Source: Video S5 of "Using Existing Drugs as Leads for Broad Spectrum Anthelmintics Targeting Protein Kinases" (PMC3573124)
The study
The authors choose existing compounds thought to bind protein kinases that are conserved among nematodes, and test them on the free-living worm Caenorhabditis elegans and on parasitic worms, including the blood-feeding nematode Haemonchus contortus. Effects are judged by worm movement and by changes in form.

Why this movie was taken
It is the control for the H. contortus larval assay, to be set beside movies of larvae given test compounds at 20 µM. About 20 first-stage (L1) larvae were put in each microtiter well with 50 µl of nematode medium and fecal slurry. Control wells in this assay received only the solvent DMSO; the caption says just "control". Movement was checked by eye at 72 hours after treatment, but the age of the worms in this movie is not stated. There is a single view, a bright round field on black, with no fluorescent marker mentioned. Strain, frame interval and scale are not given.

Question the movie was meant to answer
How do H. contortus larvae look and behave in the assay when no test compound is present?

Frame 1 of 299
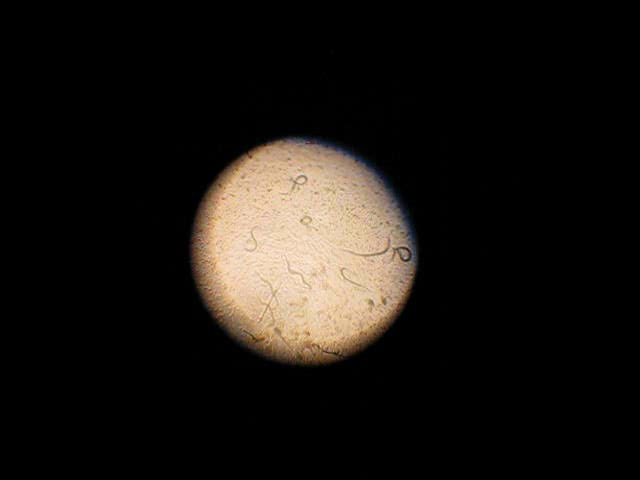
These are free-living larvae of *Haemonchus contortus*, the stages that, in nature, hatch in sheep dung, eat bacteria and molt through L1 and L2 to the infective L3. The fecal slurry here, seen as specks and clumps around the worms, supplies that food. Each larva is a pressurized tube: a flexible cuticle over fluid under pressure, with four longitudinal quadrants of body-wall muscle. In nematodes studied closely, mainly *C. elegans*, excitatory cholinergic neurons contract one side while inhibitory GABA neurons relax the other, so bends travel along the body. Movement therefore reports on nerve, muscle, cuticle and energy supply together, and a compound that disrupts kinases needed by any of them could slow or stop it. This well shows the baseline without such a compound.

About ten larvae are visible, and they hold varied shapes: tight loops, hooks, an S-curve, one with several bends along its body, and a few nearly straight. Such variety suggests muscles are bending each body independently, as expected of active animals, but a still cannot prove movement, since dead worms can also lie curved. The larvae differ in apparent length and thickness, probably through uneven growth, though depth in the fluid may contribute. Their stage cannot be judged here.

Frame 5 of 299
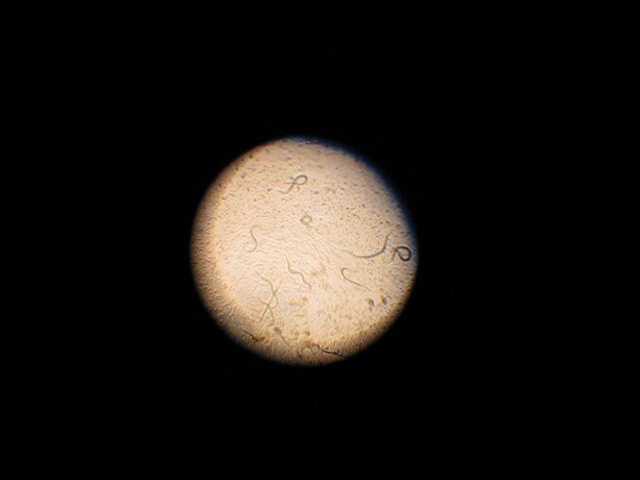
At least one larva is now visibly bending, which a still could not show: the long larva beside the dark looped one swings its short upturned end outward, and after sharpening for a frame its curve begins to open. The tightest part of the curve also moves a little way back from that end. Nearby fecal clumps hold their places, so fluid drift or a nudge to the plate is unlikely. Body-wall muscle on the inner side of the bend is probably relaxing near the upturned end while the opposite side takes up tension, with internal pressure and cuticle helping the body spring straight.

The S-shaped larva and the small ringed one also seem to shift their ends slightly, but sharpening of the image over these frames makes such thin ends hard to judge. The dark looped larva and the one with several bends barely change. No larva clearly travels, which fits so brief an interval, since bending propels a worm only once waves run along its length. Nerve and muscle therefore appear to be working in at least this untreated animal.

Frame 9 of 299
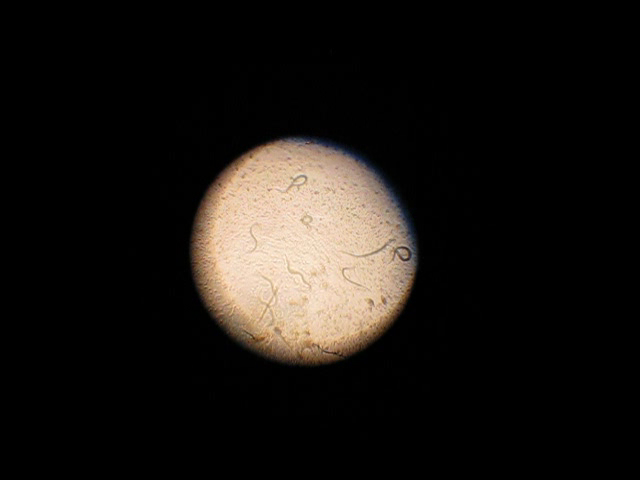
Several larvae are now flexing independently, so nerve and muscle are working well beyond the single animal noted before. In the long larva beside the dark loop, the sharp corner opens, the raised end swings down toward its neighbour, and the deepest part of the curve shifts toward the opposite end. That shift suggests a bend traveling along the body, probably as muscle relaxes on the formerly shortened side while the next segment contracts; too little of the cycle is visible to confirm a full wave.

The upper looped larva sweeps a free end outward as the crossing of its body rearranges, and the hooked larva lengthens its short arm. The S-shaped larva's lower end uncurls, supporting the earlier tentative reading. Specks stay in place, which argues against drift. The dark looped larva and the one with several bends remain almost still, perhaps resting, so even untreated animals differ in activity over brief intervals.

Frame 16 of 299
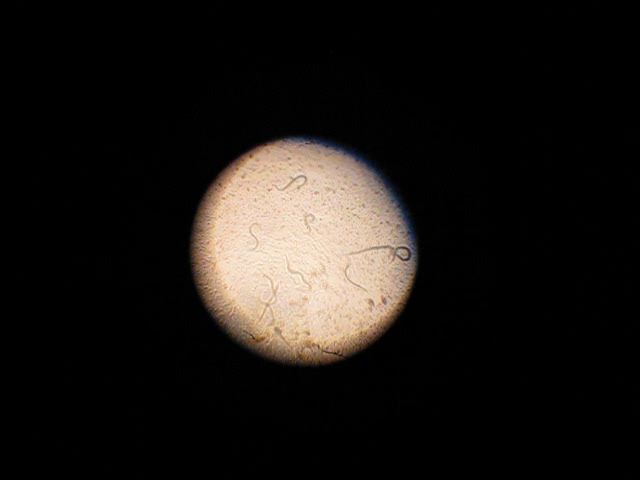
The long larva now gives good evidence of a travelling bend, which earlier could only be suspected. A new bend of opposite sense forms at its blunt end, which arches over and drops against the dark looped neighbour, while the older curve flattens and recedes toward the long tapered end. That taper is probably the tail, so the wave would run head to tail, the direction that drives forward movement in other nematodes. The likely cause is muscle quadrants swapping contraction and relaxation in sequence, although the body gains little ground.

Other larvae are unbending: the small ringed one opens into a hook with a free end extending out, the upper loop uncrosses, and the hooked larva opens into a shallow curve. Tight coils are therefore passing postures in these animals rather than fixed contracture. The dark looped larva and the one with several bends still barely move; rest, pre-molt quiescence or death cannot yet be separated.

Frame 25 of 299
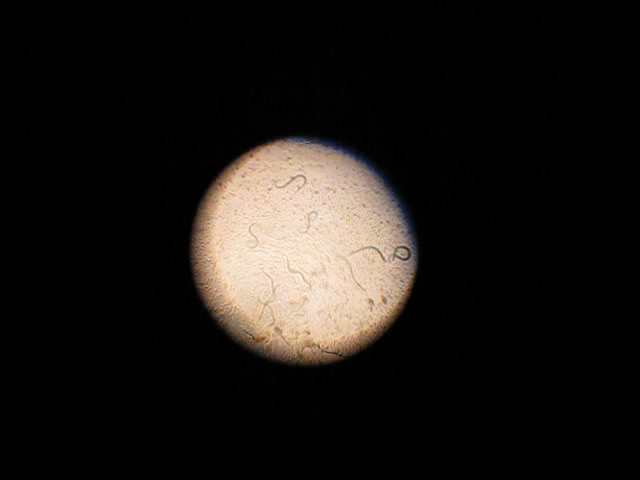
The long larva carries its new bend further back, which strengthens the case for a wave running from the blunt end toward the taper. The arch first formed near the blunt end deepens and its crest moves toward mid-body, while the blunt end swings down clear of the dark looped neighbour. Body-wall muscle is probably contracting in successive segments along the inner side of the arch. The animal still makes little headway, perhaps because the fluid gives it weak grip.

Other larvae show the alternation such waves need. The former hook below it swings its upper end across, reversing the curve there and reaching toward the long larva's tail. The small larva turns its hook into an S as its lower end curls, and the upper one curls its far end similarly. The S-shaped larva re-curls the end it had earlier uncurled, so that flexion is reversible. The dark looped larva and the one with several bends remain nearly still, leaving their condition unresolved.

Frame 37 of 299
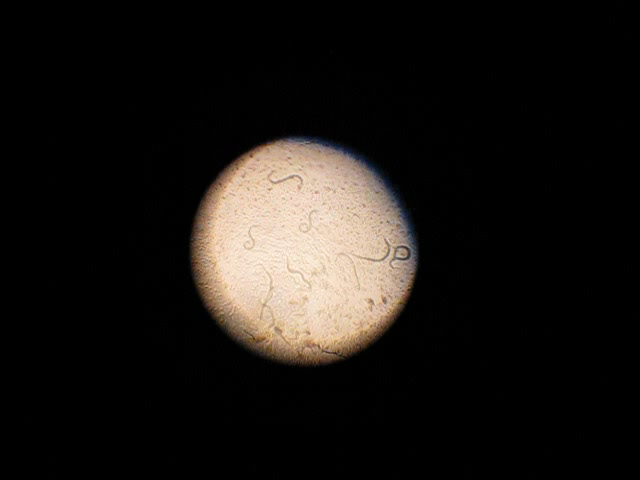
The long larva completes the reversal that rhythmic undulation requires: its arch flattens until the body is almost straight, then its blunt end sweeps up past the dark looped neighbour and a deep bend of opposite sense forms behind it. Since that end was also raised early in the movie, the animal has now gone through about one full cycle of side-to-side bending. Body-wall muscle on the formerly stretched side is probably now contracting, starting near the blunt end.

The dark looped larva is not inert, as it had seemed: its short free end extends and curls away from the ring. This begins as the long larva brushes past, so a push or touch response is possible, but the local curling favours its own muscle.

The small larva tightens its lower end almost into a ring while its upper end opens, and the upper larva curls its far end and shifts slightly that way. The larva with several bends remains still.

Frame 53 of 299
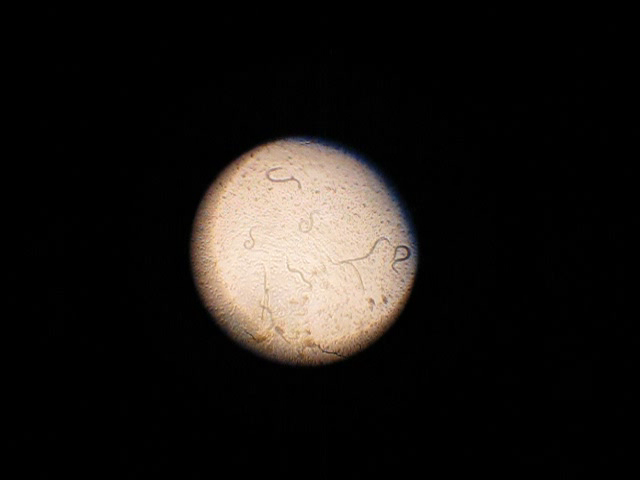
The long larva starts a second undulation, so its bending now looks like a repeating rhythm. Its blunt end folds over and dips toward the dark looped neighbour. Behind this fold an arch of opposite sense grows, while the older deep bend shifts back toward the taper and flattens. New bends have now arisen at the same end twice, which supports a wave running from the probable head to the tail. Sensing of stretch by motor neurons could pass each bend to the next segment, as in *C. elegans*, but this view cannot test that. The blunt end still makes little net progress.

The upper larva carries its far end over into a broad hook as its opposite end unfolds, and a larva beside the lower fecal clumps straightens. The dark looped larva extends its free end even after the long larva has moved clear, favouring its own muscle over a push. The two small curled larvae largely hold their coils, and the larva with several bends stays still.

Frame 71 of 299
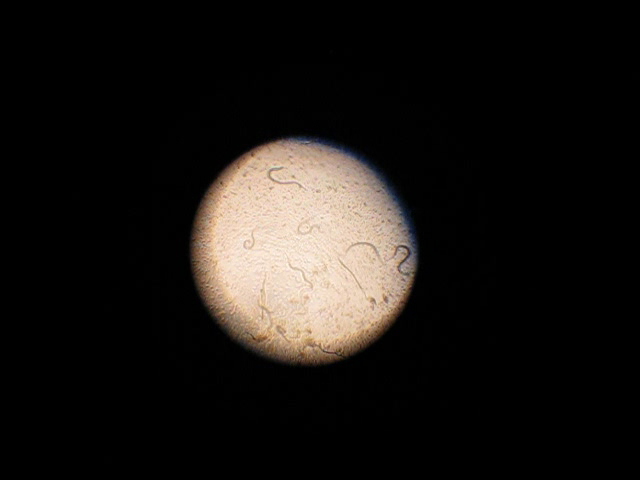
The long larva finishes passing one bend off its taper and fills its body with the next, the handover expected of a wave running from the blunt end backward. The fold near the blunt end widens into a single arch, its crest moves to mid-body, and the opposite bend behind it runs out at the taper. The blunt end then swings outward, probably as the muscle that shortened first relaxes. It still gains no clear ground.

The dark larva now uncoils: its ring opens, one end comes free toward the long larva and the other curls the opposite way, so bends of both senses coexist along its body. That settles it as alive, with working muscle, and rules out fixed contracture.

The larva below the long one straightens almost completely, the upper larva extends its hooked end, and the small central larva sweeps its free arm sideways while keeping its ring. The larva with several bends starts to change: its upper bend becomes shallower and slips slightly toward its upper end, while a thin arc, probably its own fine end, appears curled beneath its lower end. Its earlier stillness therefore looks like rest rather than death.

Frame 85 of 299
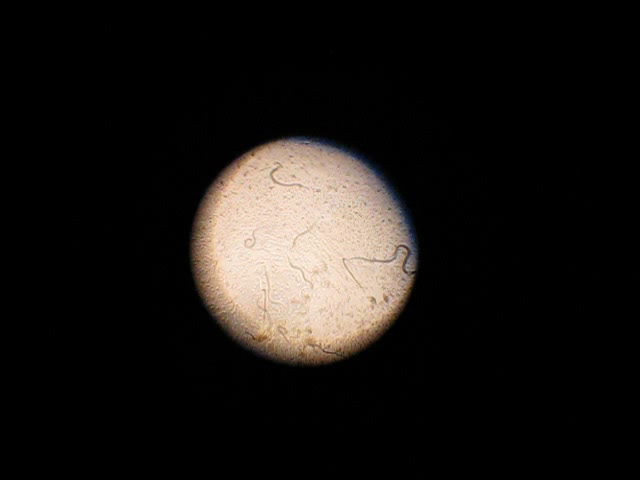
The long larva flips its curvature again, continuing the rhythm of alternating contraction. Its blunt end swings up to the dark larva, the arch flattens quickly, and then a shallow bend of opposite sense grows more slowly behind that end. Muscle along the arch's inner side has probably relaxed while the opposite side begins to shorten. Where the two worms overlap, their ends cannot be separated, so whether contact slows the stroke is unknown.

The small central larva makes the clearest change: its ring opens and the body unfolds into a gentle S, so its long-held coil was not fixed contracture either. The small larva to its left instead closes its curl almost into a ring. The larva below the long one draws away from the fecal clump and hooks its upper end, and the upper larva tightens its hook. The pair near the lower clumps rearrange their crossing. The dark larva largely keeps its opposed bends. The larva with several bends goes on flattening its upper bend, much more slowly than its neighbours move.

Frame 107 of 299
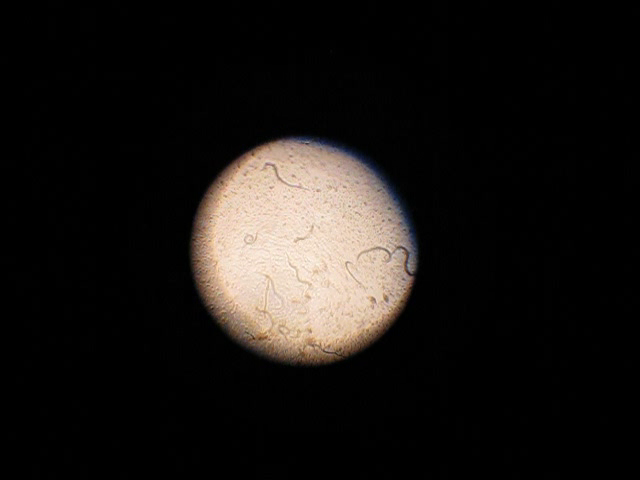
The long larva folds its blunt end for a third time, after intervals of roughly 40 and then 48 frames, so its bending is fairly regular, as a sustained motor rhythm would produce. The shallow sag flattens until the body is nearly straight beside the dark larva, then an opposite arch rises and deepens while the blunt end curls under it. Muscle on the inner side of the arch is probably shortening as the other side relaxes. The taper pulls clear of the larva below, whose upper end is itself hooked, but this mostly reflects the body curling up.

The upper larva turns its broad curve into a shallow S, and the small central larva straightens, then bends in the opposite sense. Near the lower clumps, one larva sharply bends its upper end, and another, at first bunched into a dark knot, keeps opening its coil into a ring. The larva with several bends loses its upper bends while deeper ones form below them, so its muscle is clearly working, though slowly. The dark larva unbends a little as its far end passes out of view at the field edge, while the small ringed one holds its posture.

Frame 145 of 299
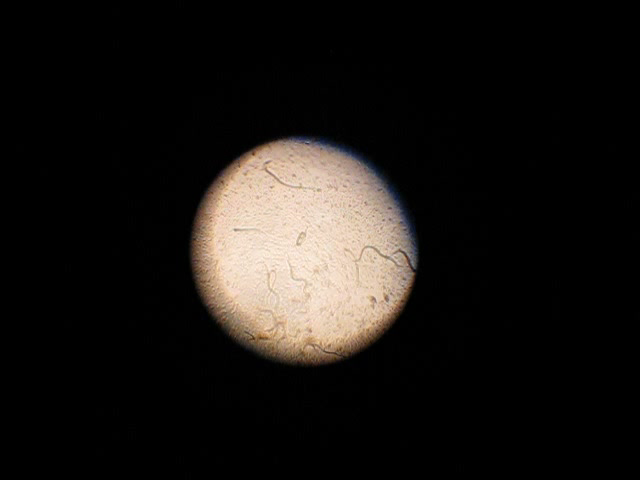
The long larva deepens its third fold before releasing it, so a bend's depth varies from stroke to stroke. Its blunt end curls under until the body almost closes into a ring, then unwinds and sweeps out across the dark neighbour, while the arch's crest shifts toward the taper. Inner-side muscle near the blunt end has probably relaxed first, as in earlier strokes. The extra curling delays this outward swing, so the rhythm is looser than the first folds suggested.

The small ringed larva holds its coil, then within a few frames unwinds into a nearly straight body, so that ring was a held posture rather than paralysis. The small central larva does the opposite, closing into a loop and keeping it. The dark larva goes on unbending into an almost straight body that runs out of view at the field edge. The larva below the long one reverses its upper hook, and the upper larva's hook flattens before its end folds anew. The larva with several bends deepens its new bends into a step as the older ones disappear, which confirms that its muscle works too.

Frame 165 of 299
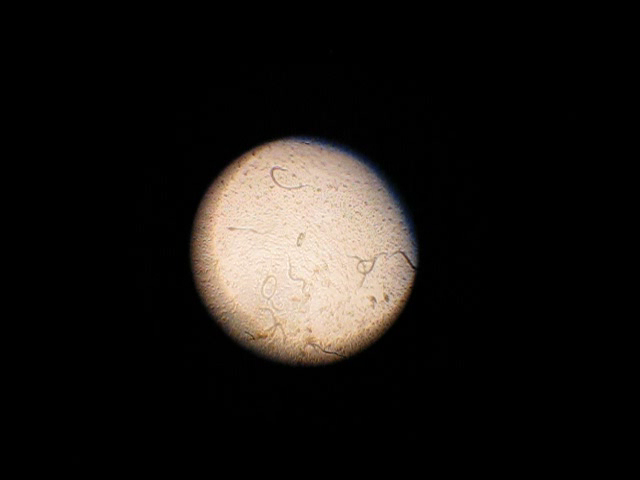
The long larva appears to reverse the direction of its wave. Until now its bends moved from the blunt end to the taper; here the arch's crest shifts steadily toward the blunt end, which flattens and draws back beside the dark larva. More of the body passes behind the opposite bend, and the tapered end curls round quickly behind the larva below until it lies back across its own body as a loop. If the blunt end is the head, this is probably backing up. In *C. elegans*, different motor neurons drive backward and forward waves [PMC5780044], so such a switch would show flexible nervous control. A separate tail curl remains possible while the two worms overlap.

The upper larva bends its thicker end round into a C, mostly early, then holds it. The formerly ringed larva pushes its thick end outward. Near the lower clumps, two crossing larvae bow apart, so the narrow loop enclosed between them widens into a rounder ring. The small central larva keeps its coil, and the one with several bends changes little.

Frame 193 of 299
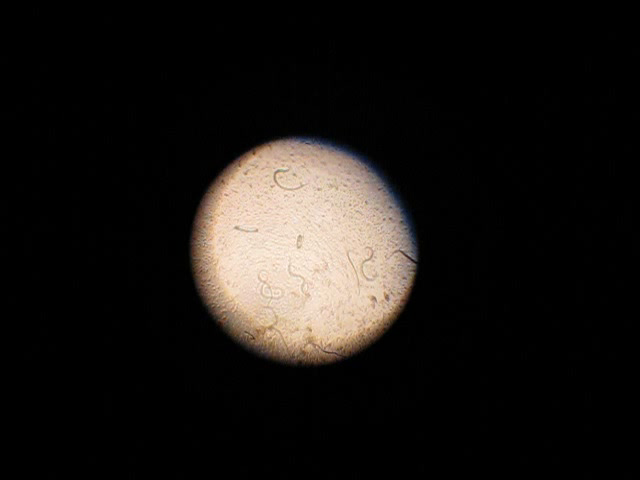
The long larva goes on moving tail-first, which makes backing up the better reading of its reversed wave. Its tapered end slides across its own body, emerges on the far side and curls up into a hook, while the blunt end draws in behind and follows the body round until it comes free and the loop opens into an S. The body advances along its own curve by roughly half its length, so contraction is probably starting near the tail and being passed forward. The new bend is at the taper, not at the presumed head. The larva below unbends and the two separate.

Near the lower clumps, the two crossing larvae curl further: one closes its upper end into a small loop, and the other hooks its lower end to the side. Together they resemble a chain of loops, so each worm's share is hard to trace. The formerly ringed larva appears to shorten steadily; nematode muscle shortens the body little, so its thin half is probably tilting or curling out of focus. The upper larva holds its C and the small central larva its coil, while the one with several bends softens its step slightly.

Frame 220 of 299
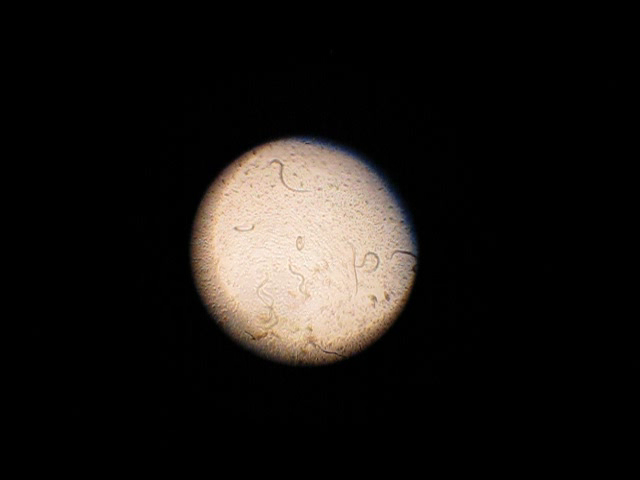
The long larva continues its reversed wave. The hook formed at its tapered end widens and travels through mid-body into an open ring, as the opposite bend flattens and runs out at the blunt end. Late on, the tapered end leads the animal against the larva below and turns the opposite way, starting the next bend. Successive bends thus arise at the presumed tail, so this is sustained backing rather than one tail curl. The larva below first hooks its upper end toward it, then straightens, so muscle relaxation also looks intact.

The upper larva now shows a wave in the other direction. Its thicker end quickly swings outward, a new opposite bend grows there, and the old C flattens toward the thin end, probably as contraction swaps sides in sequence.

Near the lower clumps, one of the crossing larvae unfolds into a zigzag while the other coils its lower part tighter. The formerly ringed larva raises its thin end into a shallow U, fitting curling rather than shortening. The small central coil widens slightly; the larva with several bends barely changes shape, although its bends slip slightly toward its upper end.

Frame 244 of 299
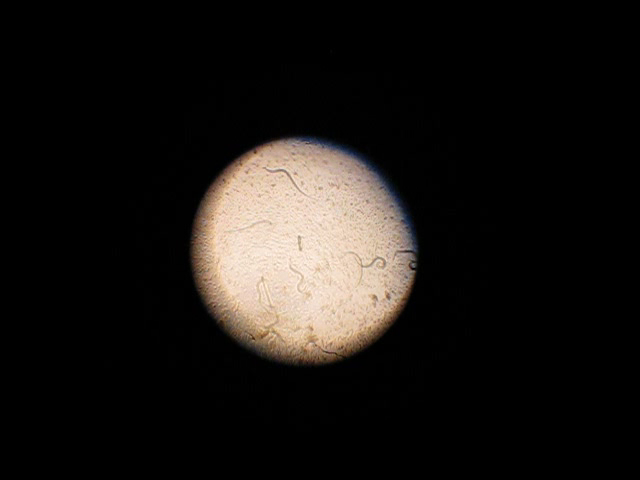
The upper larva carries its new bend backward, strengthening the case for a wave running from the thicker end, probably its head, toward the thin end. Its hook opens as that end swings out, the crest shifts along the body and the old curve behind it flattens. It gains only a little ground.

The long larva keeps reversing. Its tapered end reaches past the larva below, and the open ring moves forward and tightens into a hook at the blunt end, as expected of a bend running off the head during backing. The larva below bows, but their overlap leaves ownership of the crossing ends uncertain.

The formerly ringed larva quickly unfolds its U into a long, shallow S, then mostly holds it; regaining full length confirms that its shortening was only curling or tilting. The small central larva's coil gradually narrows to a dark bar of unchanged height, probably by turning edge-on, though its limbs could be pressing together. At the field edge a tight ring comes into view beside the dark larva, probably its own hidden part curling back. Near the lower clumps, the zigzag larva seems to fold into a hairpin, though two overlapping bodies could look the same. The larva with several bends rounds its lower end slightly.

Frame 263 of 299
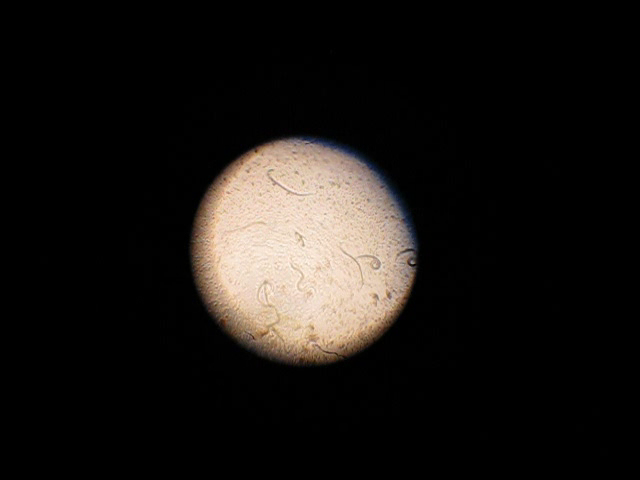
The upper larva reverses its curvature, but probably not by a head-to-tail wave. Its arch flattens where it lies, the body passes through a nearly straight shape, and the opposite curve near the thin end spreads toward the thicker end, which then curls over in the same sense. Muscle may be activating from tail to head, a brief reversal, or along much of one side at once, so the forward wave I described did not continue.

The long larva straightens the bend behind its tapered end and then curls it the same way as the hook at its blunt end, so bends of opposite sense stop following one another from the tail and its backing appears to pause. Its taper draws back toward the larva below, which unbends its upper end; their overlap still limits attribution.

The larva with several bends extends and curls its thin lower end into an extra bend, while its other bends keep slipping slowly toward its upper end. The small central larva splays its dark bar into two limbs, so the narrowing was reversible. The dark larva keeps one limb in view beside its ring and tilts it, and the hairpin shape near the lower clumps widens. The formerly ringed larva largely holds its posture.

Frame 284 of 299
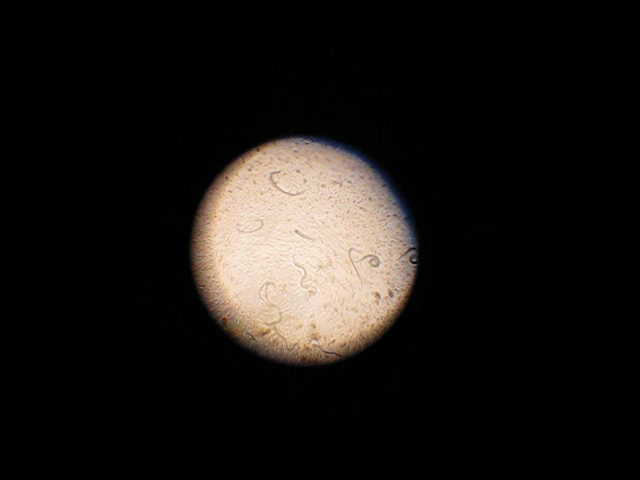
The formerly ringed larva ends its pause with a strong one-sided contraction, which confirms it was resting rather than failing. Its shallow S flattens first, then its inner end hooks over quickly and the bend deepens until the body forms an open ring. Curvature builds mainly from that end, but whether this is its head is unclear.

The larva below the long one folds its upper end abruptly toward it while the rest of its body straightens, so one region can flex as another relaxes. The fold occurs close to the long larva's free end; contact might have prompted it, but this cannot be shown. The long larva mainly holds its end hook.

The upper larva gradually deepens one same-sense C along its body, favouring sustained activity of one side over a new wave. The small central larva brings its limbs together, then appears as a lengthening straight bar, probably unfolding, although tilt may contribute. The dark larva straightens its free arm, and the hairpin larva rounds into a loop. The larva with several bends changes only modestly.

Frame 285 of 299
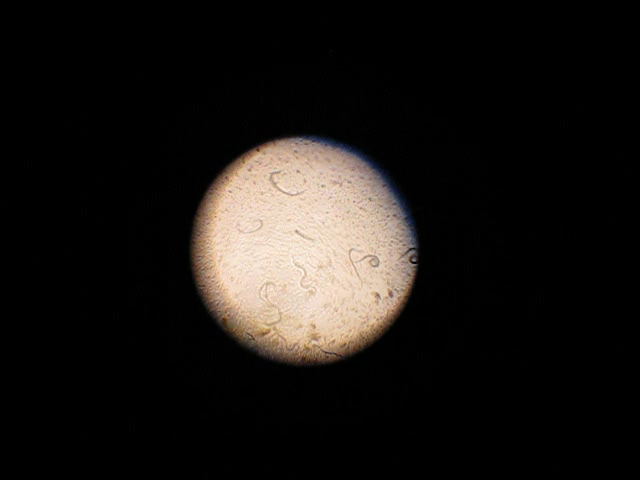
The larvae do not visibly change posture over this single frame. The formerly ringed larva keeps its open ring, the upper larva its C, the small central larva its straight bar, and the larva below the long one its folded upper end. The only widespread difference is in the texture of the fecal specks, which comes from image sharpness rather than moving worms or fluid.

This stillness is no sign of failing nerve or muscle, because these animals' bends have taken several to tens of frames to develop. Each larva is probably either partway through a slower stroke or holding its shape, with muscle tone balanced against internal pressure and the elastic cuticle; one frame cannot tell these apart. Activity in this untreated well therefore has to be judged over longer stretches, since even a healthy larva looks motionless over so short an interval.

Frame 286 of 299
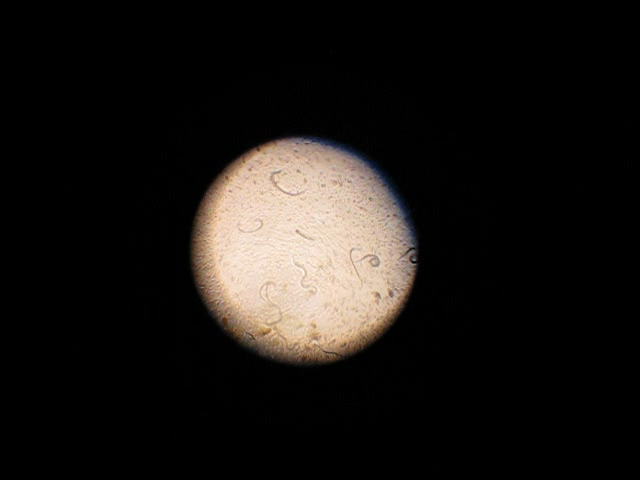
The larva below the long one begins to release its fold: its folded upper end, which had drooped toward the long larva, lifts until it stands almost straight out from the body. The change is small but lies in the limb alone, since the rest of its body and its neighbours stay put, so it is bending rather than drift. Muscle on the inside of the fold is probably starting to relax.

The other larvae hold their postures over this single frame. The upper larva keeps its C, the small central larva its straight bar and the long larva the hook at its blunt end. The formerly ringed larva's thin inner end looks slightly different, but the change is no larger than the frame-to-frame variation in sharpness, so it cannot be read as the ring opening.

Such brief intervals mostly catch pauses or small parts of longer bends. They give no reason to suspect weakening in these untreated animals, most of which have already both bent and unbent.

